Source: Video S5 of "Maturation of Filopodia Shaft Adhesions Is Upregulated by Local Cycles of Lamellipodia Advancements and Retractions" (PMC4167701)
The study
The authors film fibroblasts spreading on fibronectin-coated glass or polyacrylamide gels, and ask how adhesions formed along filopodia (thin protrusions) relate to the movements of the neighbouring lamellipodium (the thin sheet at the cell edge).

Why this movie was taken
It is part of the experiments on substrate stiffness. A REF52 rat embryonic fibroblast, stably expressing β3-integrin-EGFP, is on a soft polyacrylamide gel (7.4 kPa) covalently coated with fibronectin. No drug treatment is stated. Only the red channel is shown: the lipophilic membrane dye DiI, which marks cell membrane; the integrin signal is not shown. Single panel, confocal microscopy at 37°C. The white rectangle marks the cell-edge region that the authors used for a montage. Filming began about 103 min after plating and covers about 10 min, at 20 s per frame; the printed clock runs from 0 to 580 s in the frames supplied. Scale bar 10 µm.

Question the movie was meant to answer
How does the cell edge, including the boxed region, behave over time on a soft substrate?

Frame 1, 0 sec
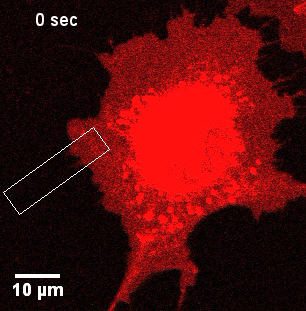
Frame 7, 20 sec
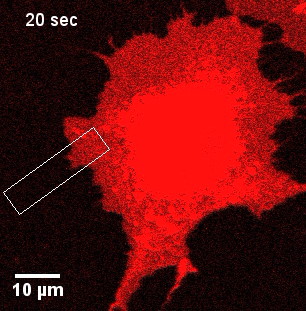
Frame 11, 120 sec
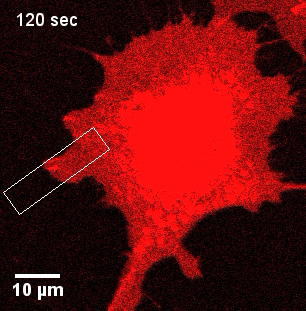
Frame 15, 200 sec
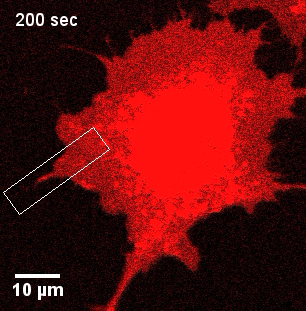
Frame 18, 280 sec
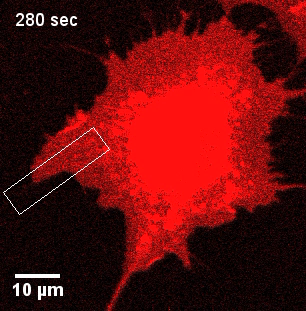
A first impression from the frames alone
One spot on the gel repeatedly stops the edge: the point returns or stays there, sheet fills in to it, then passes it. Seen: the small point at the base of the slim strand sits at this place at 0-20 s. The replacement extension swings about 1-3 µm past it at 40-80 s. From about 140 to 480 s the tip is always found within roughly 1 µm of the same spot, whether it is a broad point, a bare spike (300-320 s) or the corner of a sheet. Sheet fills the arc behind it at 380-440 s, stops about level with it, and moves beyond it only from about 500 s. Inference: this may be a longer and cleaner foothold than the boxed one, setting the reach of the sheet for minutes on a soft gel and then ceasing to limit it. The authors boxed the tongue, so this site may not have been analysed. Alternatives are a gel or fibronectin irregularity, or geometry set by tension in the margin.

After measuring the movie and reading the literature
One edge point stays put on soft gel
In one cell on a soft gel, a small corner of the edge stayed within about one micrometre of the same place for about five minutes while the sheet beside it drew back and refilled, which suggests it was holding on there, but whether it stopped the sheet is not shown and no adhesion marker was released.

Two tests decide this finding, and neither favours its headline. The integrin channel that would show an adhesion at the spot is not released. The claim that the spot repeatedly stops the sheet rests on one approach, and came out weak when checked.

This fibroblast sits on a 7.4 kPa gel and is the authors' example of an edge that ruffles for want of stable attachment. The first reader saw a corner, outside the authors' box, that seems held in place.

What is seen: from 140 to 440 s the corner stays within about 1.2 µm of one place in 14 of 14 frames, scatter about 0.4 µm in each direction. Stage drift is too small to explain it. The sheet beside it did not stay still: it drew back until the corner was a bare spike 4.4-4.7 µm long at 320-360 s, then refilled, while the tip barely moved. A loose corner should have gone with its sheet, so some attachment to the gel is the simplest reading. That is inference.

What speaks against the rest: the sheet stood level with the tip for only 40 s. Pauses that long occur in 92 of 405 tests around the cell margin, and this same front stood still for longer about 2 µm short of the tip. It then went about 4 µm past and was back at that level by 580 s, so neither 'stops' nor 'ceases to limit' is supported. At 0-120 s the sharp tip is within 1 µm in 0 of 6 frames, so a foothold present from the start is unproven. The corner is also not special over the whole film: it ranks first among 37 margin sites at 1 µm in the chosen window, ties for first at 0.7 µm, and is only fifth of 52 over all 26 frames.

By eye, a lasting edge corner on the same gel in Video S6, and an edge site in Video S8 on glass, carry β3-integrin streaks. Measured, the S6 corner is only moderately bright for its edge (67th-81st percentile), with poor tip detection, so the analogy is weak.

The source paper already states that sheets pause at or overrun filopodial adhesions, on soft gel and glass. Figure 4C shows only the box of this cell and captions it as lacking stable adhesions. Anchored filopodia and adhesion-linked festoons are known. What remains is one held edge point in one cell: a minor qualification of that caption.

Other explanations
1. Corner shaped by edge tension without a gel attachment: about 0.15. For: arcs between points are usual for a contractile edge. Against: a loose corner should withdraw with the sheet; this one stayed while a 4.4-4.7 µm spike appeared. No perturbation available.
2. Gel or fibronectin irregularity (could coexist with attachment): about 0.1. For: corner back within 1 µm at 580 s. Against: 0 of 6 early frames with sharp tip within 1 µm; no bead or fibronectin image, untestable.
3. Several short-lived attachments in turn: about 0.3 of the attachment case. For: 0.6 µm drift, shape changes, 20-40 s sampling. Against: no clear jump.
4. Artefact for the fixed tip: about 0.05. Windows move <=0.9 px, except the tether window (about 4 px then -1.8 px), read as shape change; thresholds give tips within about 7 px of each other in 140-480 s. Choice after the fact is real: full-film rank is 5 of 52.
5. For the stopping claim, ordinary pausing and chance alignment: about 0.8. For: 92 of 405 sector tests pause as long; longer pause 2 µm short of the tip.

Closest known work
Nearest: PMC4167701 (source, opened): same cells and gel, sheet advances to a filopodial adhesion and pauses or overruns it, with integrin seen; left as new here is only one unanalysed edge point, in a cell captioned as lacking stable adhesions, seen without a marker. PMC2535565 (opened): new adhesions locally slow actin flow, with festooned lamellipodium/lamellum boundary whose apexes match stress fibre ends, likely adhesions; inner boundary, not this outer edge. PMC2910478 (opened): filopodia can be anchored by focal complexes; no sheet-refill sequence in passages read. PMC8391736 (opened): concave arcs explained by line and surface tension on micropatterns; not a dynamic foothold on gel. PMC4589889 and PMC3086868: title and opening only, not opened.

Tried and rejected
First persistence table counted a corner of the white box as a tip; removed in checks. Persistence re-run at three radii and three time windows: top rank holds only for 140-440 s. Pause control: 92 of 405, which rejects the level pause as evidence of stopping. Tether-window shift of about 4 px read as shape change, since other windows move <=0.9 px. Automatic tips at 480-500 and 560-580 s sit on other corners, so front and lower-limit measures are used there. S6 integrin test run: 67th-81st percentile, debris shifts up to 6.8 px and tip detection is poor, so it neither supports nor refutes. 'Bare spike at 300-320 s' moved to 320-360 s.

